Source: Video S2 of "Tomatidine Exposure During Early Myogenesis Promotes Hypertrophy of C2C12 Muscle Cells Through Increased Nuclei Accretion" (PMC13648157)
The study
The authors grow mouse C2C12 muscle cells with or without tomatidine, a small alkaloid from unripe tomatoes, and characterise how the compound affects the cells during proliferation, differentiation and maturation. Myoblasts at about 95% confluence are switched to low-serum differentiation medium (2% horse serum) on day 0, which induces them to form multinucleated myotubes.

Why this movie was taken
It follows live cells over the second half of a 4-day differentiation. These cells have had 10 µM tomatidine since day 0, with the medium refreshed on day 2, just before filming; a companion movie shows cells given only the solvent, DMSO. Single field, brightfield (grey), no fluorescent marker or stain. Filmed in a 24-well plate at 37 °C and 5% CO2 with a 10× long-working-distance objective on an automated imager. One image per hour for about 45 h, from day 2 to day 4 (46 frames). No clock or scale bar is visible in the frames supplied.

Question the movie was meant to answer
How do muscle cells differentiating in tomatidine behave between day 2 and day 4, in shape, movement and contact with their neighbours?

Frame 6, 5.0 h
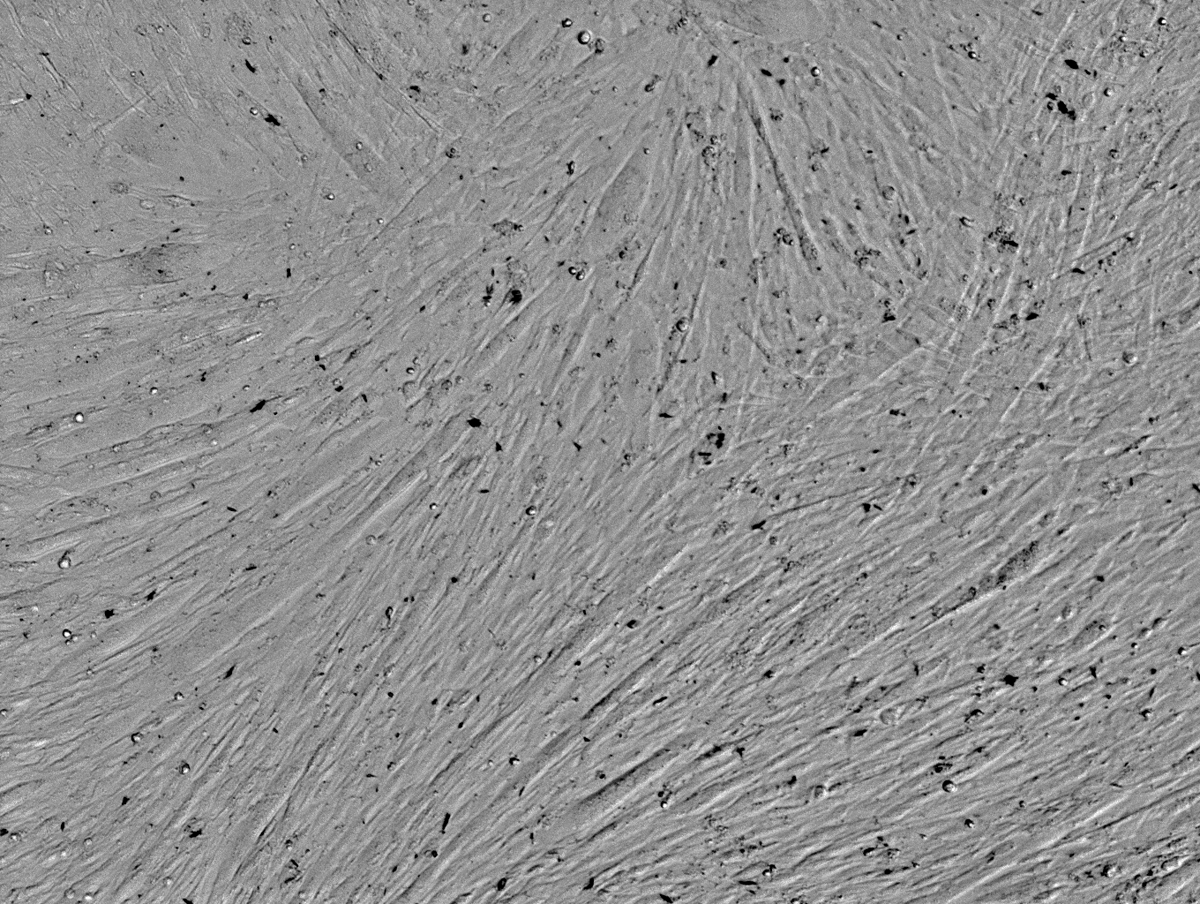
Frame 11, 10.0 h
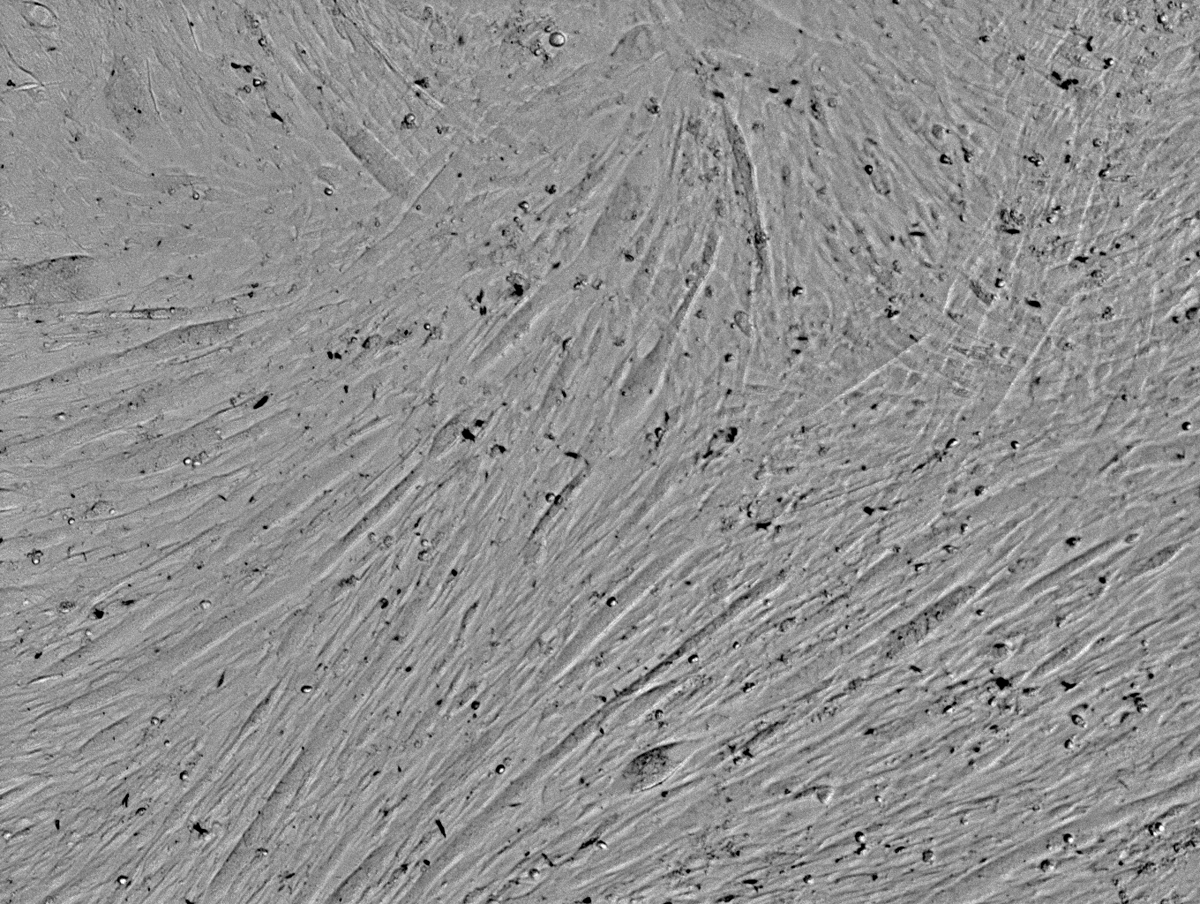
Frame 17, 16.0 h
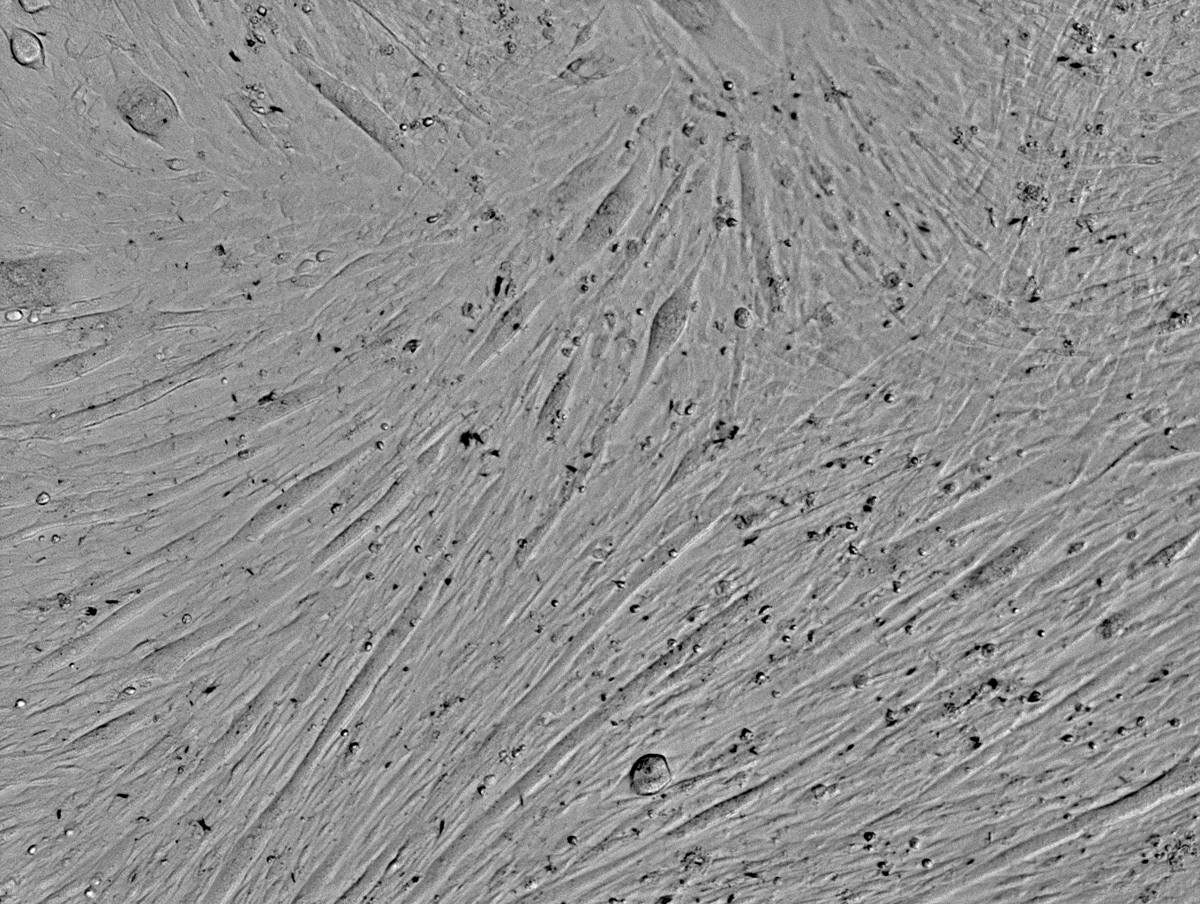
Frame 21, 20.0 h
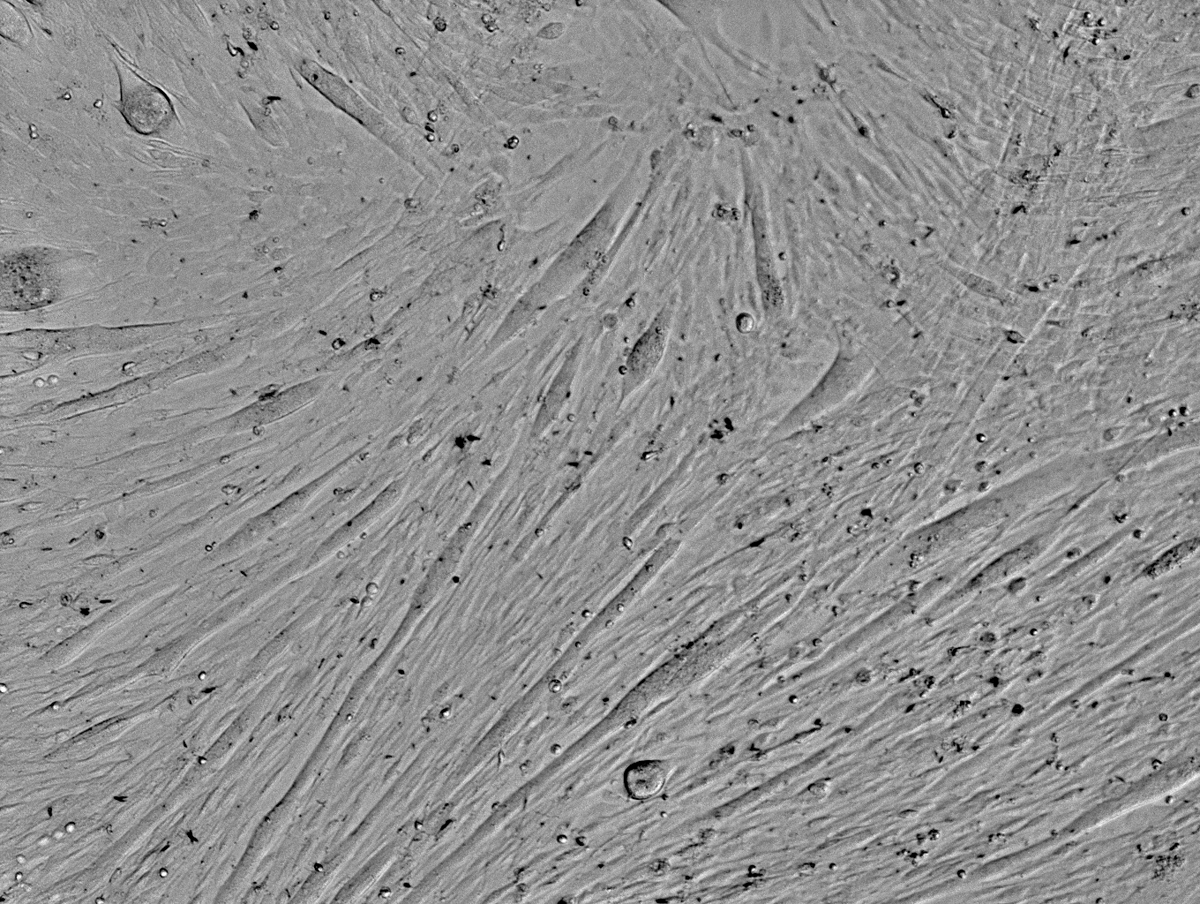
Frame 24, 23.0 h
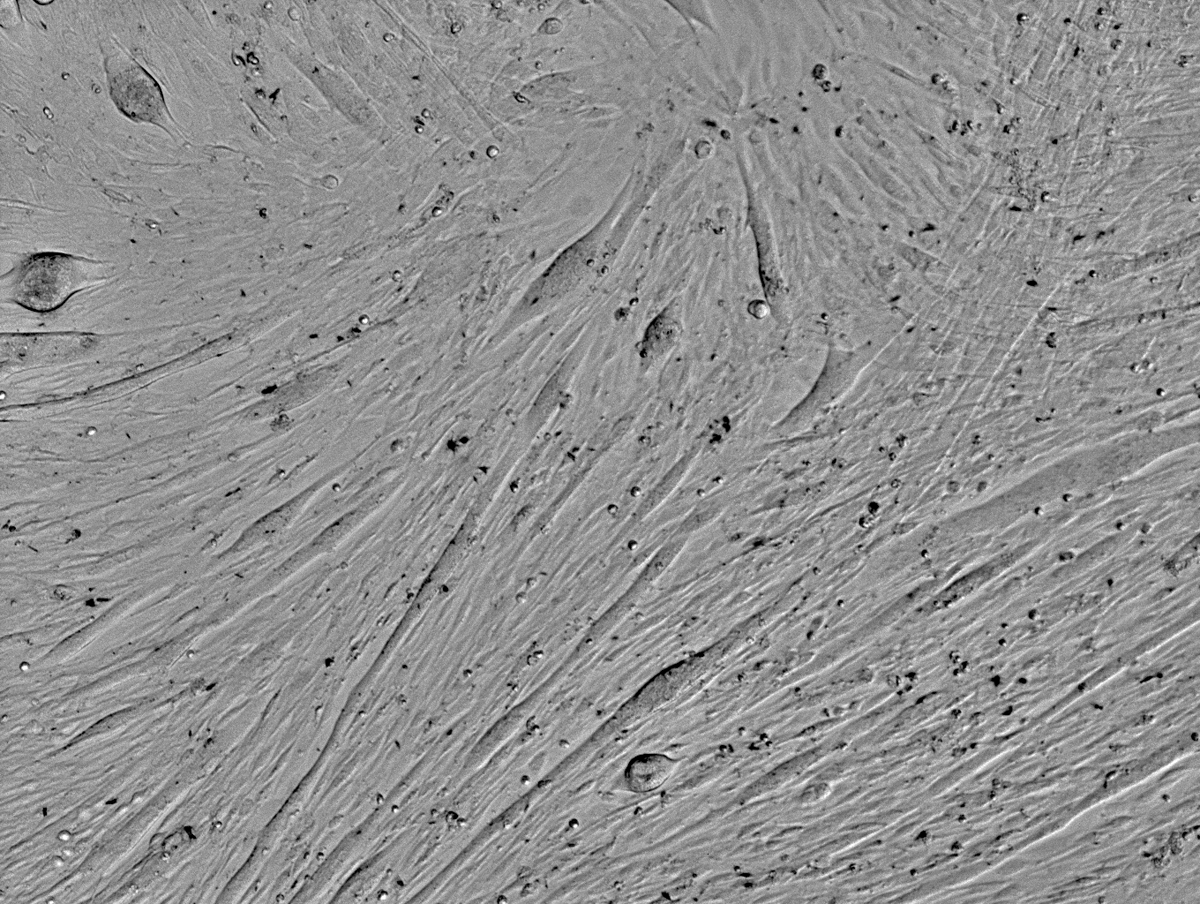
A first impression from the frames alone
The granular traveller appears to shuttle along one track for about 37 h before becoming part of the later merger. The notes follow this body only to its second reversal. Across the sheets, a granular patch on the same track reaches its outer end around 5 h, its inner end around 12 h, the outer end again around 18 to 19 h and the inner end around 24 to 25 h. Smaller shifts follow until the strap there joins the broad strap's granular end at 37 to 38 h. Continuity between hourly frames is judged by eye, so identity is probable only. If it is one body, two explanations compete. A motile cell may be shuttling with periodic repolarisation, as known for cells on narrow tracks. Or a cluster of nuclei or organelles may be travelling inside a long, nearly stationary myotube, in which case the movement is not migration. The later joining would then need rereading as contents moving between parts of one existing cell.

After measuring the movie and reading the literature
One granular muscle body reverses along its lane
In a film of tomatidine-treated mouse muscle cells, one dark granular body, followed by eye, moved out, back and out again along one lane over about 23 hours, then abruptly changed size beside a neighbouring strand, so it cannot be securely followed to the later merger.

What is missing comes first. Whether a cell or its contents moved could not be tested, since there is no membrane or nuclear label and the tips are rarely visible. Blind scoring was not done, and the DMSO movie was only viewed. No tracker recovered the path without guidance from my hand track: two failed, and a texture score went against the path (p = 0.95).

What is seen is one body, in one movie. In strips rotated to the right-hand stream, a dark granular patch moves about 150 px up and right by 5 h, returns about 105 px by 11-12 h, goes out about 120 px by 18 h, and is coming back at 22-23 h. Hourly images overlap and frame shifts are small, so drift is not the cause. Darkness follows the path better than time-shuffled versions (p = 0.002), although shifting the whole path by 20 px scores higher. A tracker confined to the body's corridor found the same number of turns and outscored nine displaced lanes, but its inner turn reached only -10 px against -55 by eye.

The first reader's 37 h history fails at 24 h. In one hour the patch becomes about 40% longer and 50% wider, and the line separating it from the strap above weakens. That line partly returns by 26-28 h, so overlap is as likely as fusion. The strap that joins the broad strap at 37-39 h may be a composite. Three turning points establish reversals, not a period.

The granules appear to carry an outline with them, which mildly favours a crawling myocyte or short myotube over contents in a fixed tube. Lines extending beyond the patch point the other way, and the first outer turn shows no shortening. I therefore leave the mechanism open at about 55 to 30.

Reversal along the alignment axis is known in dense neural progenitor culture and on microlanes; myonuclei also travel inside myofibres. The source paper says large tomatidine myotubes migrate non-linearly and fuse, but the passages read do not mention reversals. The image of Fig 4B was not available; the supplement's text was read. Nothing here concerns tomatidine's effect.

Verdict: one ordinary-looking example of a known kind of movement, with its ending overextended. Imaging every 5-10 min with a sparse membrane label and a nuclear dye would decide it.

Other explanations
1. Contents (nuclei or organelles) moving within a long, nearly stationary tube: about 30%. For: lines beyond the patch; granules also redistribute in the neighbouring broad strap at f20-34. PMC13518885 shows myonuclei alternating motion and pauses in cultured myofibres. Against: the outline bulges with the patch; nuclear speed there is 0.21-0.27 um/min (13-16 um/h), probably slower than 50 px/h, but the pixel size is unknown, so speed is not a test.
2. Different bodies in succession: about 10% before 23 h (large hourly overlap, no second such body seen in the lane); about 50% for a composite or different body after 24 h.
3. Passive carriage by sheet flow: about 5%. Some debris beside the lane moves far less than the patch; local flow was not measured.
4. Stage drift: excluded by checks.

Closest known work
Nearest opened: PMC11923915 (passages): neural progenitors in dense nematic culture reverse stochastically along their alignment axis every 1-2 h, in many tracked cells. Same: back-and-forth motion along the axis in a dense sheet. Different: cell type, shorter interval (here about 6 h, n = 1), no myotube.
PMC7153896 (passages): isolated MDA-MB-231 cells go pole to pole on 120-270 um microlanes over 36 h, shortening at the ends. Different: imposed lanes, isolated cells.
PMC13518885 (passages): labelled myonuclei move and pause inside cultured myofibres; nearest to the contents rival.
PMC13594122: opened, but the keyword read returned nothing even for 'nuclei', so it is effectively unread.
Not opened (search results only): PMC10019763, PMC10912675, PMC9626447.
Left as new: only one example in differentiating C2C12, with slower reversals.

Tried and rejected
Free texture kymograph tracker and free dark-plus-texture tracker: neither followed the body. Texture score along the path: against the path. Corridor-limited dark tracker: kept as moderate, non-independent support. 37 h single-body track: rejected at f24-25. A depolarise-and-shorten cycle: not kept, as the first outer turn shows no shortening. Periodicity: not kept, three turning points in one body. Pixel size not obtained. Tracker on DMSO and blind scoring of shuffled strips: not done.

